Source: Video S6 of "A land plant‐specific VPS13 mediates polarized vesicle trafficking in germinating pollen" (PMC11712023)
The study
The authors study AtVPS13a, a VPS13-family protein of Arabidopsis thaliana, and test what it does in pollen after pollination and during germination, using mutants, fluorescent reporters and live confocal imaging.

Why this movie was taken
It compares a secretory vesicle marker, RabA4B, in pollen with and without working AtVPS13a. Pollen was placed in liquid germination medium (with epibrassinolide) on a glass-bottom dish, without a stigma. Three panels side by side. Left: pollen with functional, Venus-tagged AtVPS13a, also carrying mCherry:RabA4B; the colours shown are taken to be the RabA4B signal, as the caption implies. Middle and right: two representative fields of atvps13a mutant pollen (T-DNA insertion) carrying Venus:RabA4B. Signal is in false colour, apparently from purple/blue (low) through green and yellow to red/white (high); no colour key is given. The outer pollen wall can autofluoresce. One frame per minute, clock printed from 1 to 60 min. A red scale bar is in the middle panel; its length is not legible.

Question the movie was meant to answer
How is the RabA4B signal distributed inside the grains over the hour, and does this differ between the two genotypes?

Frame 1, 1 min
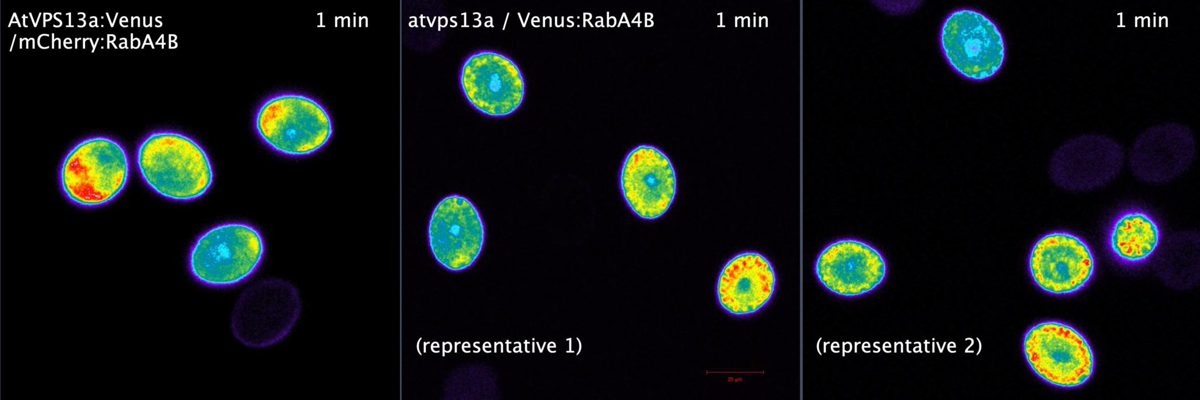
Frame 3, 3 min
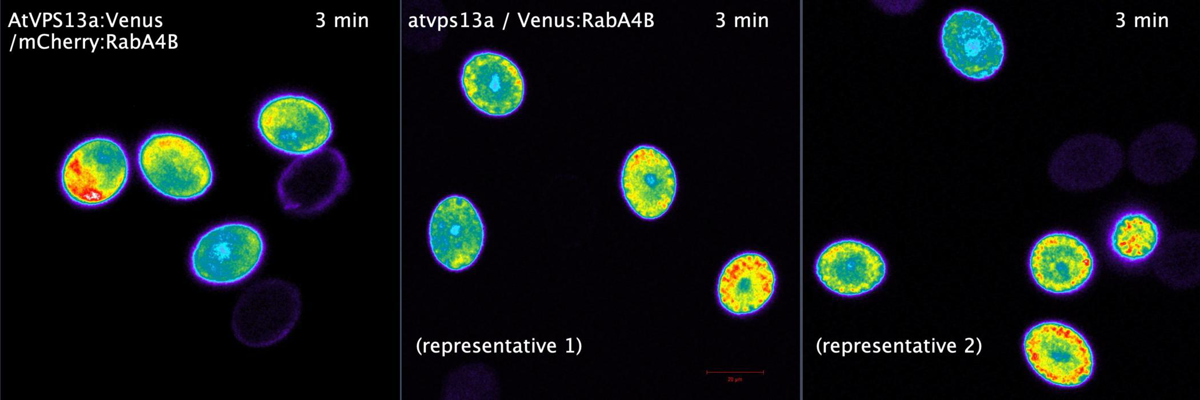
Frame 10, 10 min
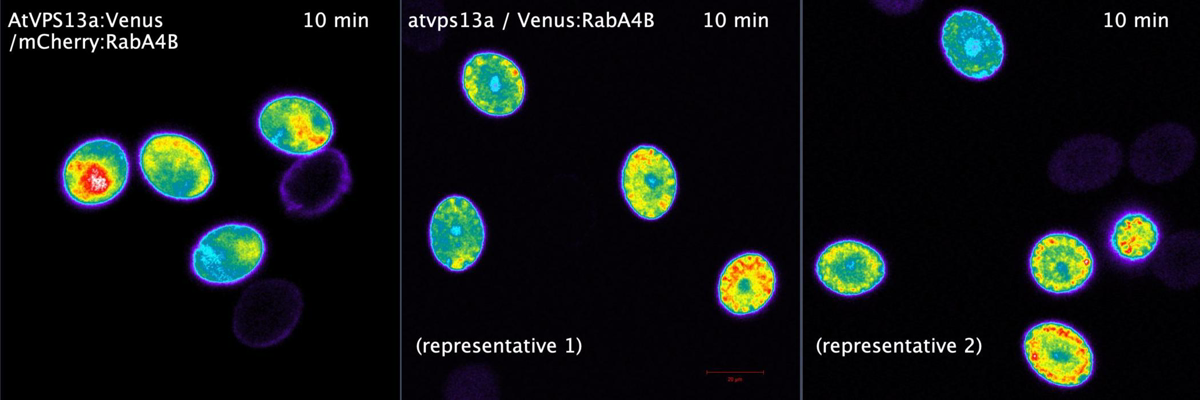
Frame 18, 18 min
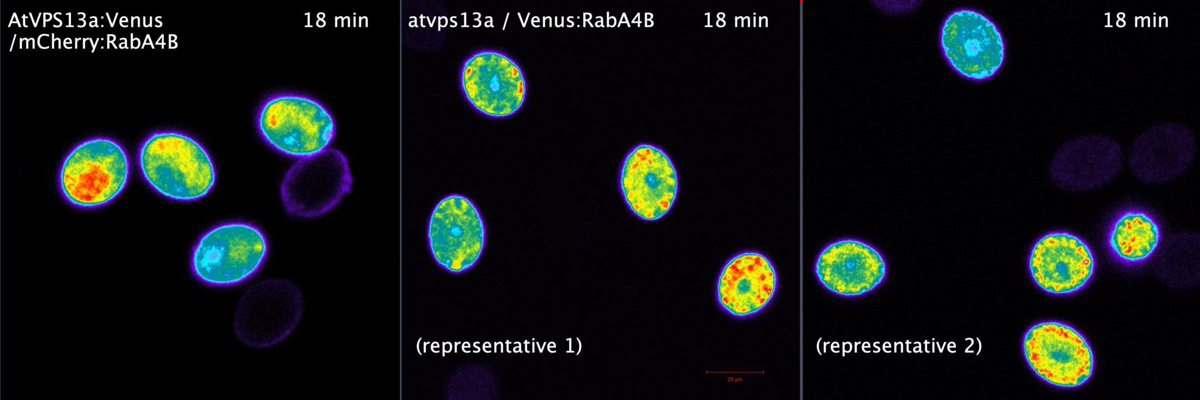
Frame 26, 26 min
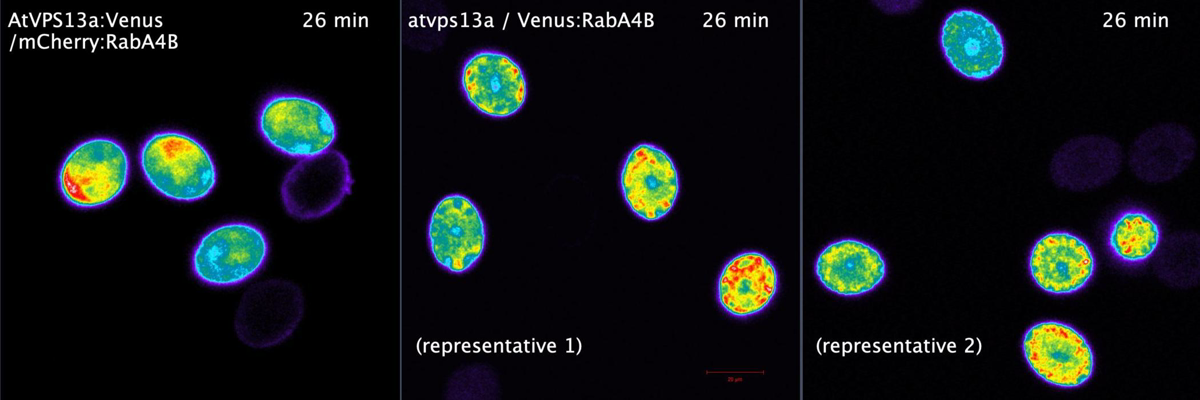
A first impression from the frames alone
RabA4B seems to alternate between two opposite cortical regions of one grain. Seen: at 1 min this grain has a broad patch at one end and a small spot near the opposite side. Foci then appear on the contact-facing side (9-11 min), at the far end (18-19), near the contact (21-22), at the far end (29-31), at both ends (41-43), at the far end (46-49), near the contact (54) and at the far end (56-60). The notes treat these as unrelated transient foci, but they recur in two broad regions, as if two sites compete for a shared vesicle pool. Established: fission yeast cells show alternating Cdc42 activity at their two tips. Inference: ungerminated pollen may run a similar two-site competition, perhaps between apertures. The contact-side foci do not all sit at exactly the same point, so two fixed sites are not proven.

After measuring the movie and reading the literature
One dominant pulsing pollen pole, brief opposite foci
In one pollen grain that had not grown a tube, a vesicle marker was brightest at one pole in 50 of 60 one-minute frames, a pole the authors had apparently already plotted, and on the contact side in only 9, so it has one main site with brief shifting excursions and not two equal alternating sites.

Two things cannot be tested here: whether material moves through the single visible plane, and whether two polarity sites compete. There is no z-stack and no polarity or aperture marker.

A pollen grain must choose one place to push out its tube, and RabA4B vesicles gather there beforehand. The first reader saw patches appear on two opposite sides of one grain and suggested competition.

The patches are real. Video S3 is the same recording with VPS13a and bright-field added. Perimeter kymographs show contact-side foci at 8-13, 21-22 and 42 min, and a weak one at 54 min. VPS13a co-varies there, so this is not single-channel noise.

They are not equal partners. The far pole is brightest in 50 of 60 frames, the contact side in 9, and contact foci scatter over 340-60 degrees. Evidence for antiphase is mixed: r=-0.40 (p=0.056), r=-0.53 (p=0.013, uncorrected) for the mCherry/Venus ratio, none for VPS13a alone. Four of six contact peaks fall within 2 min of a far trough, near chance because those windows cover 28 of 60 min. There is no steady period. Two of four labelled grains show clear antiphase without changing pole, one does not, and 0 of 9 mutant objects do. Antiphase alone therefore does not show two sites.

The source paper had captured the main component. The third RabA4B panel of Fig. S10a, read by eye, matches my far-pole trace at r=0.978, against at most 0.54 in other grains. The authors apparently named this pole the polarized site. I found no description of the contact-side foci.

In Video S4 the VPS13a maximum stays near the pole in 97 of 120 frames but lies at 135-270 degrees in 21, and far and opposite calcium correlate positively (+0.44). Brief excursions may therefore recur, though that ellipse was hand-placed; regular alternation was not seen.

My reading is one site with pulsatile loading and brief gatherings elsewhere (about 65%). Redistribution from a shared pool is inference. Focus is the main rival (about 15%): contact-side signal correlates 0.44 with outline area. A dark body in both channels contributes at 17-36 min. Two-site competition is about 10%. Touch fits only the first burst, and a small peak precedes the neighbour.

Nearest known: pollen ROPGEF domains that come and go and drift within 5-10 um. What remains new is three opposite-side episodes in one grain. Z-stacks every 10-15 s with an active-ROP reporter, followed to germination, would decide.

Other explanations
(a) Material moving through one optical plane, untestable here. For: no z-stack for these movies; area correlates 0.44 with contact-side signal; sharpness 0.25-0.35. Against: outline nearly constant; pulses match the authors' grain-normalised trace. About 15%.
(b) Displacement by an excluded body. For: a region dark in both channels at 320-360 deg, about 17-36 min. Against: antiphase strengthens in the mCherry/Venus ratio (-0.53). About 8%.
(c) Two competing polarity sites (Cdc42-like). For: ratio antiphase, contact side leading at 8-13 min, opposite-side maxima in S4. Against: 9 of 60 versus 50 of 60 frames, scattered foci, event matching near chance, no antiphase in Venus, no stable period, no polarity reporter. About 10%.
(d) Touch response to the neighbour that arrives by 3 min, near 35-45 deg by hand estimate. For: timing of the first burst. Against: a small peak at 40 deg already exists at 1-2 min. About 2%.

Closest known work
PMC12043234 (opened), nearest: ROPGEF8/9/11 domains in Arabidopsis pollen last 2-12 min, vanish, return, and in about 50% of cases drift laterally within 5-10 um of the germination site. Same: transient, mobile pre-germination polarity. Differs: GEFs, sites always near each other. Left as new: only brief RabA4B foci on the roughly opposite side, three episodes in one grain.
PMC12428091 (opened): in tomato pollen Ca2+ rises at several apertures, then at one. Differs: species, Ca2+, no alternation.
PMC4404733 (opened): ARO1-GFP vesicles gather transiently beneath the future site 3-20 min before germination. Differs: one site; F-actin marks the opposite side.
PMC7464287 (opened): model of anticorrelated Cdc42 tip-to-tip oscillations in fission yeast. Differs: regular, GTPase.
PMC8116050 (start of abstract only): competition of polarity sites in yeast.

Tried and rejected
Automatic recovery of the colour table failed; hand-set nodes used. Equal alternation rejected by dwell, 50 versus 9 of 60 frames. Fixed contact site rejected by scattered angles. Event-by-event alternation not established: 4 of 6 matches, near chance. No stable period. Purely volumetric cause weakened by the ratio. No repeated frames. My first wording that antiphase is general was dropped: 2 of 4 labelled grains, 0 of 9 mutant objects, S4 calcium positive. My first summary of S4 understated its opposite-side maxima (21 of 120 frames) and is corrected. Not run: pool conservation, streaming, z position, blinded digitisation of Fig. S10a.

